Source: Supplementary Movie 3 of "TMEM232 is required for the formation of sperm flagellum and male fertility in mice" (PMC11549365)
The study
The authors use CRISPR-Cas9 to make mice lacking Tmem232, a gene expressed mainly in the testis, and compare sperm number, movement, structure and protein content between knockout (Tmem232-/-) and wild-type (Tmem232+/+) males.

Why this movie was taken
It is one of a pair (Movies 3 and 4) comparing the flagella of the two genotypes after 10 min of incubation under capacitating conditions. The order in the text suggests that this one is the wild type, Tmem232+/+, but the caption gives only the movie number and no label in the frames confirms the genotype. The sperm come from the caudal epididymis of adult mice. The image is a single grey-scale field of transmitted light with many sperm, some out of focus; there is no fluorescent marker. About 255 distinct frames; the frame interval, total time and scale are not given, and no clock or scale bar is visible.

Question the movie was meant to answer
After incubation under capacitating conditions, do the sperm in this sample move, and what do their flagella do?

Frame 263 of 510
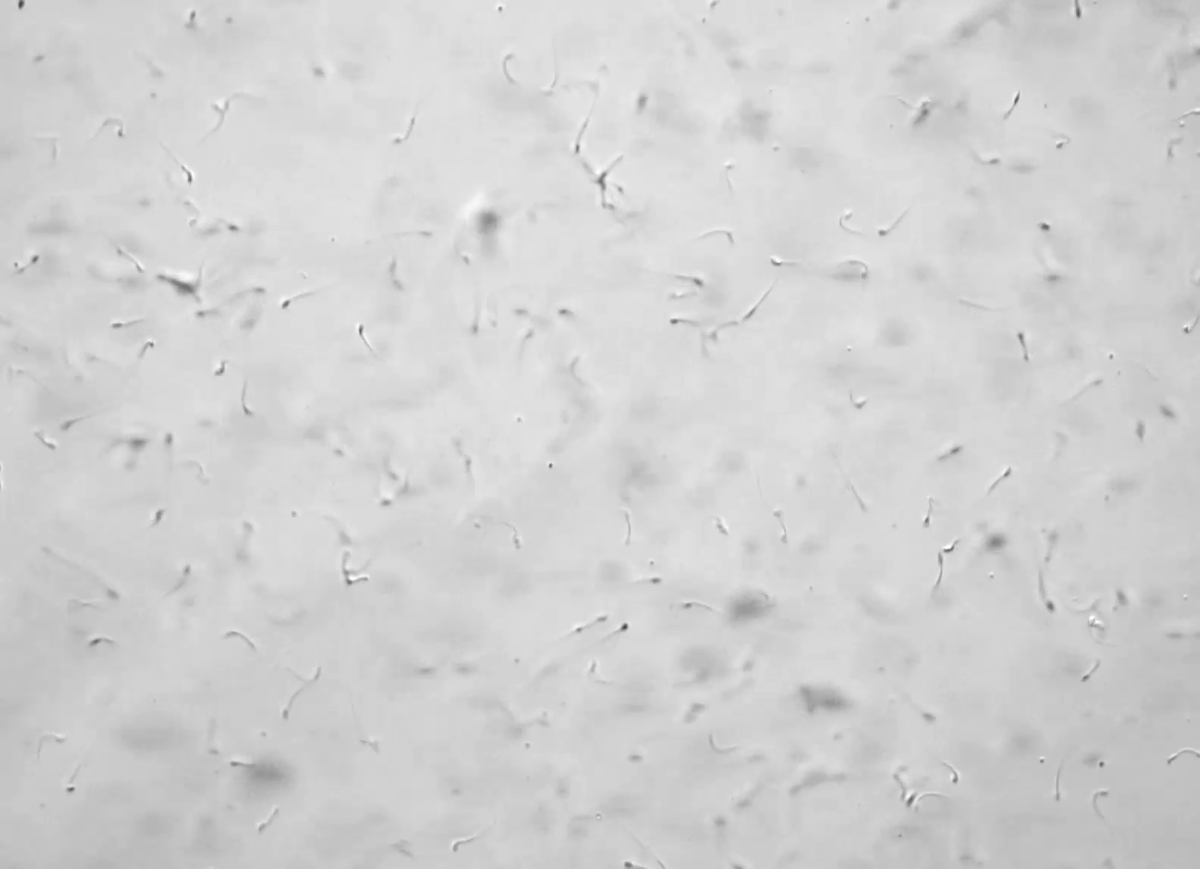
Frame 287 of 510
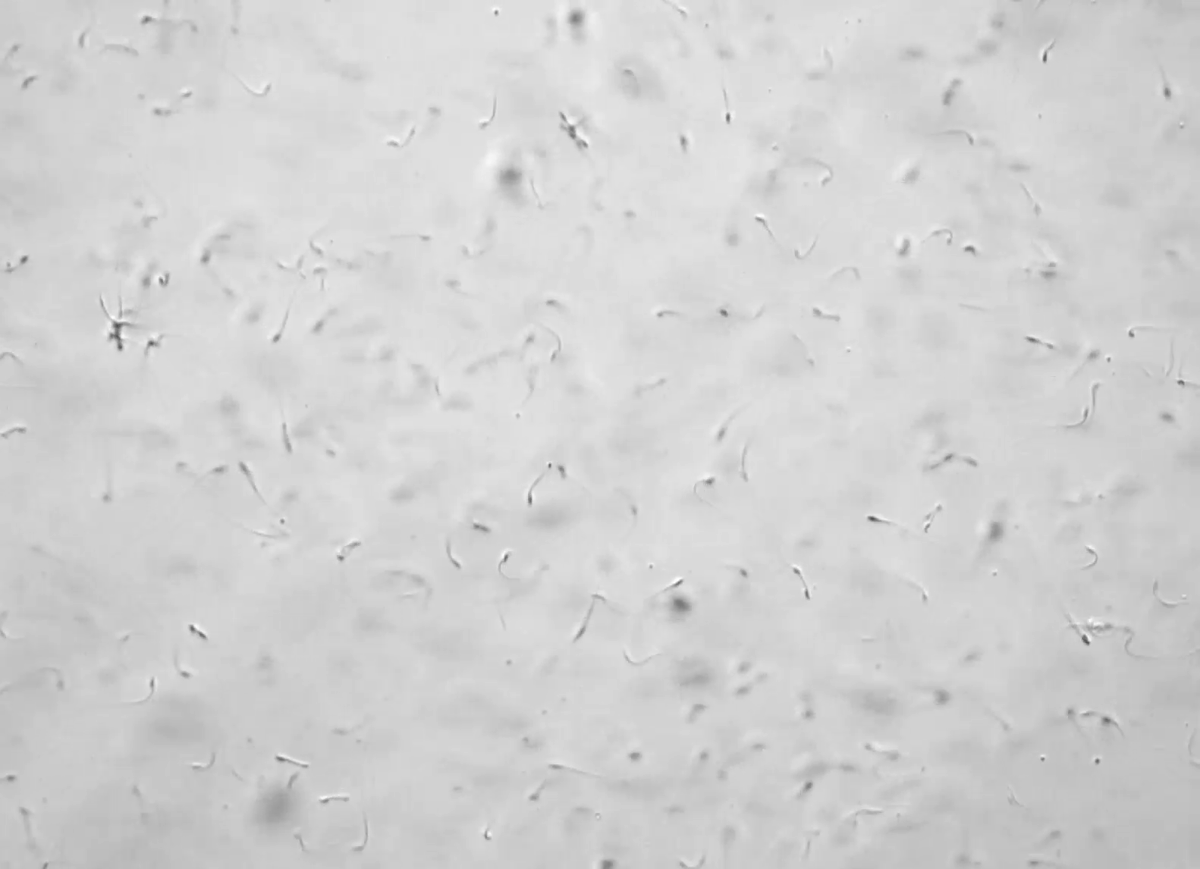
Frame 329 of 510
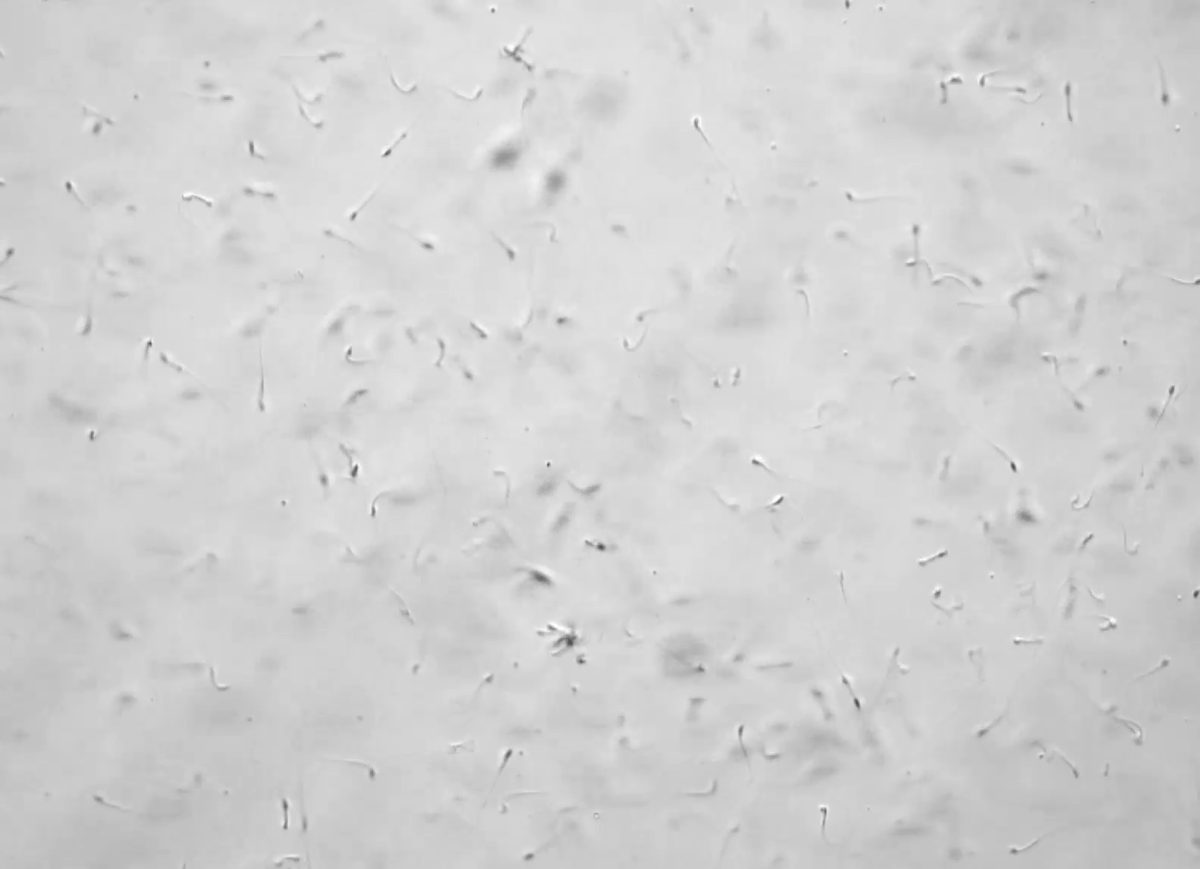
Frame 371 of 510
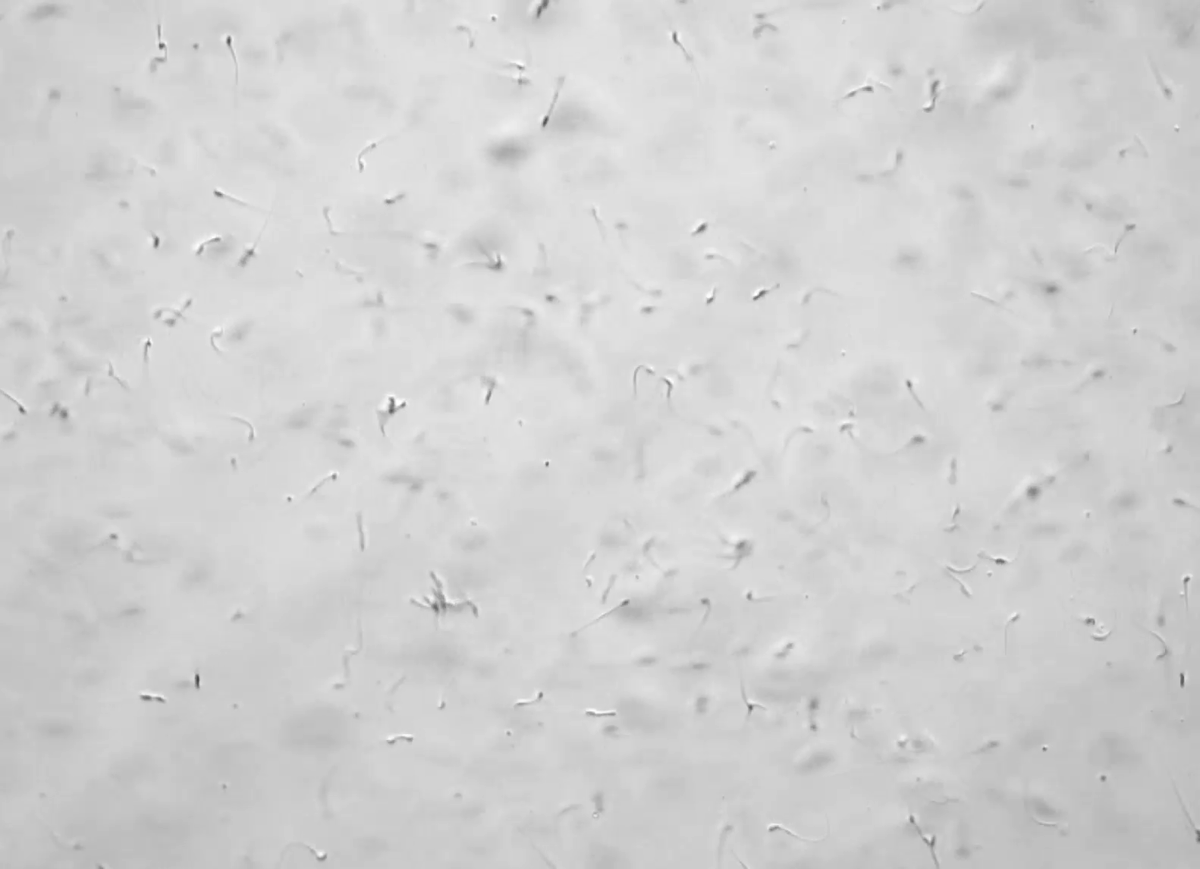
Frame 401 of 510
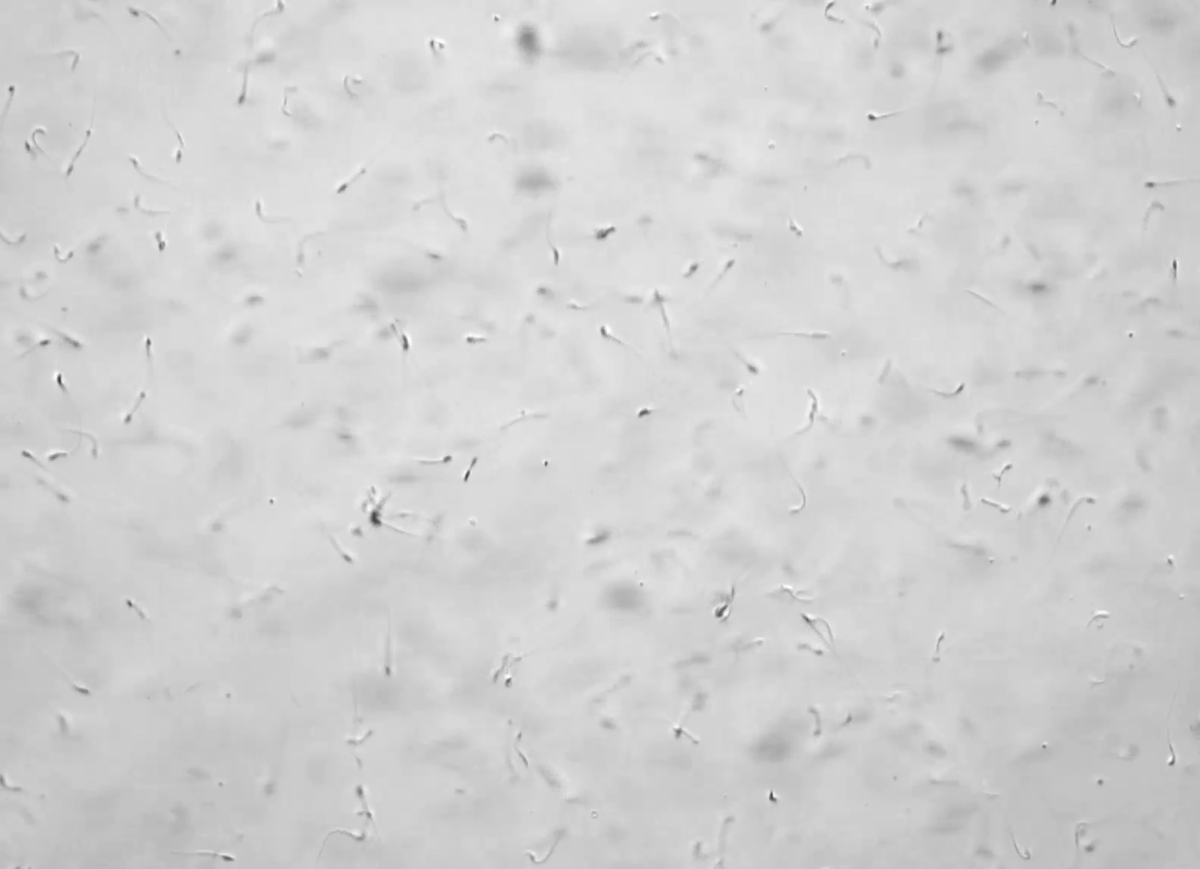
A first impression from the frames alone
Travelling groups appear joined behind the midpieces, with free heads in front and flagella trailing. Frames: when they travel, both groups put stout rods (about head plus midpiece) in front. The rods converge on a rear hub from which thin tails trail (fan at 305, splayed star at 329-334, fan at 392-401, dark front with nearly parallel tails at 421-436). Known: deer mouse sperm adhere at or near the head hook (PMC4123693), and a house mouse trio joined at the head has been described (PMC4354980). The geometry here seems different. Inference: adhesion lies near the rear of the midpiece, where the annulus sits and where cauda mouse sperm often carry the cytoplasmic droplet. A sticky droplet or annulus membrane would leave the heads free and let aligned tails add their thrust. Tail entanglement is the plain alternative.

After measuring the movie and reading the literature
Swimming sperm stars joined behind free heads
In a movie of (probably normal) mouse sperm, three of four small moving clusters examined are held together behind the heads, roughly where the midpiece ends, while the fourth is joined the usual way, by the heads.

The mechanism cannot be tested here: no label marks heads or annulus, and arm lengths are seen only in projection. What can be judged is shape and direction, and the claim holds for one of the two groups named.

Mouse sperm released into medium often stick together. The usual account places the contact on the head, near its hook, so a group swims head clump first with tails streaming behind. The first reader saw two groups that seemed to reverse this: heads free in front, cells joined behind the midpieces.

For the star this holds. Over frames 304-412 some five to nine stout arms with dark rounded free ends meet at one hub, and thin tails leave mostly on the other side. The arms lie forward of the hub in 92% of 112 frames from this single group. An earlier, cruder test was weak, with its best axis 60 degrees off travel, because the fan swings widely. The neighbour does the opposite: 19% of 78 frames, with a compact dark front and trailing flagella. That is the familiar head-joined form.

Two more groups have free ends and a rear hub, making 3 of 4 examined. In the four-armed one (frames 222-299) the arms mostly trail, so leading with the heads is not a rule. By eye, Movie 1 has a three-armed example, and immobile sperm in Movie 4 show heads on one side of a narrow hub and tails on the other. The search was neither blinded nor exhaustive.

Where is the hub? In three straight single sperm the thick part ends 36-38 px behind the front of the head. The longest star arms reach about 35-39 px, but most are shorter, and those of the four-armed star are about 21-33 px. Foreshortening could explain this. A hub near the end of the midpiece is likely but not shown. A sticky annulus or droplet, tails tangled up against the stiffer midpiece, and debris in the large star all remain open.

The searched text of the source paper, Figs 3 and 5, supplementary legends and table do not mention groups; Fig. 2 and supplementary images were not opened. House mouse groups of 3-30 sperm attached by heads and flagella were reported in 2007, swimming slower than singles, and head-joined duos and trios in 2014. Flagellar contact is therefore known. What is left is the free-head geometry beside a head-joined group in one field: a new case of a known kind. The genotype is inferred from motility and text order.

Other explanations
What holds the rear-hub groups (shares add to 100%):
1. Tail entanglement or knotting behind the stiff midpiece, about 45%. For: a flexible tail could slide until it stops at the stiffer midpiece, giving the same arm length; Movie 1 shows plain tangles. Against: narrow hub with separate radiating tails (378, 388).
2. Specific sticky droplet or annulus membrane, as the first reader proposed, about 20%. For: position. Against: no droplet is resolved; single sperm show at most a modest contrast rise near the end of the midpiece (276, 432), as an in-focus midpiece would.
3. Debris, mucus or a cell at the hub, about 20%. For: dark hub in many frames; Movie 1's anchored star may have a core. Against: in some sharp frames (328, 370, 394-396; 222-229 for the four-armed star) the hub looks like crossing rods.
4. Other or mixed flagellar contact, about 15%.
Separately: head-to-head adhesion seen in projection is unlikely for the stars (rounded dark free ends) but is about 85% likely for the neighbour. Focus or repeated-frame artefact is rejected for shape: the star's geometry persists over about 100 frames.

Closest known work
Nearest: PMC1764683 (opened): house mouse cauda sperm in vitro form groups of 3-30 attached 'at both the heads and the flagella'; groups swim slower than singles (112 vs 149 um/s). Same: species, source, flagellar contact, group size. What is left as new: free heads with a hub behind the midpiece, and both geometries in one field. Its text does not describe this; its Fig. 2D-E and video were not seen and might.
PMC4354980 (opened): mouse duos and a trio attached at the head, often by the hook. Matches the neighbour, not the stars.
PMC4123693 (opened): Peromyscus groups joined at or near the hook; star-shaped aggregates predicted to be slow. Opposite polarity.
PMC11584178 (opened): linked sperm in the living mouse tract were rare (three cases) and not faster; principal pieces not visible.
PMC9591104 (bull sperm bundles): abstract only.

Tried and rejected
Crude forward/back quadrant test on the unsmoothed hub track: weak for the star, best axis 60 deg off; followed by a hub-recentred vector with smoothed direction, chosen after seeing the first result. Outer thin-texture asymmetry was uninformative for the star (0.75 vs 0.76). First track of the upper-left star began at a misread position and was discarded. A repeat-frame check ran out of memory, so repeats rest on a check. Speed gain by grouping not tested: no clock or scale, single sperm not tracked; the star moved about 3.1 px per file frame net. Searches on droplet, tail adhesion, conjugation and agglutination found no closer match.

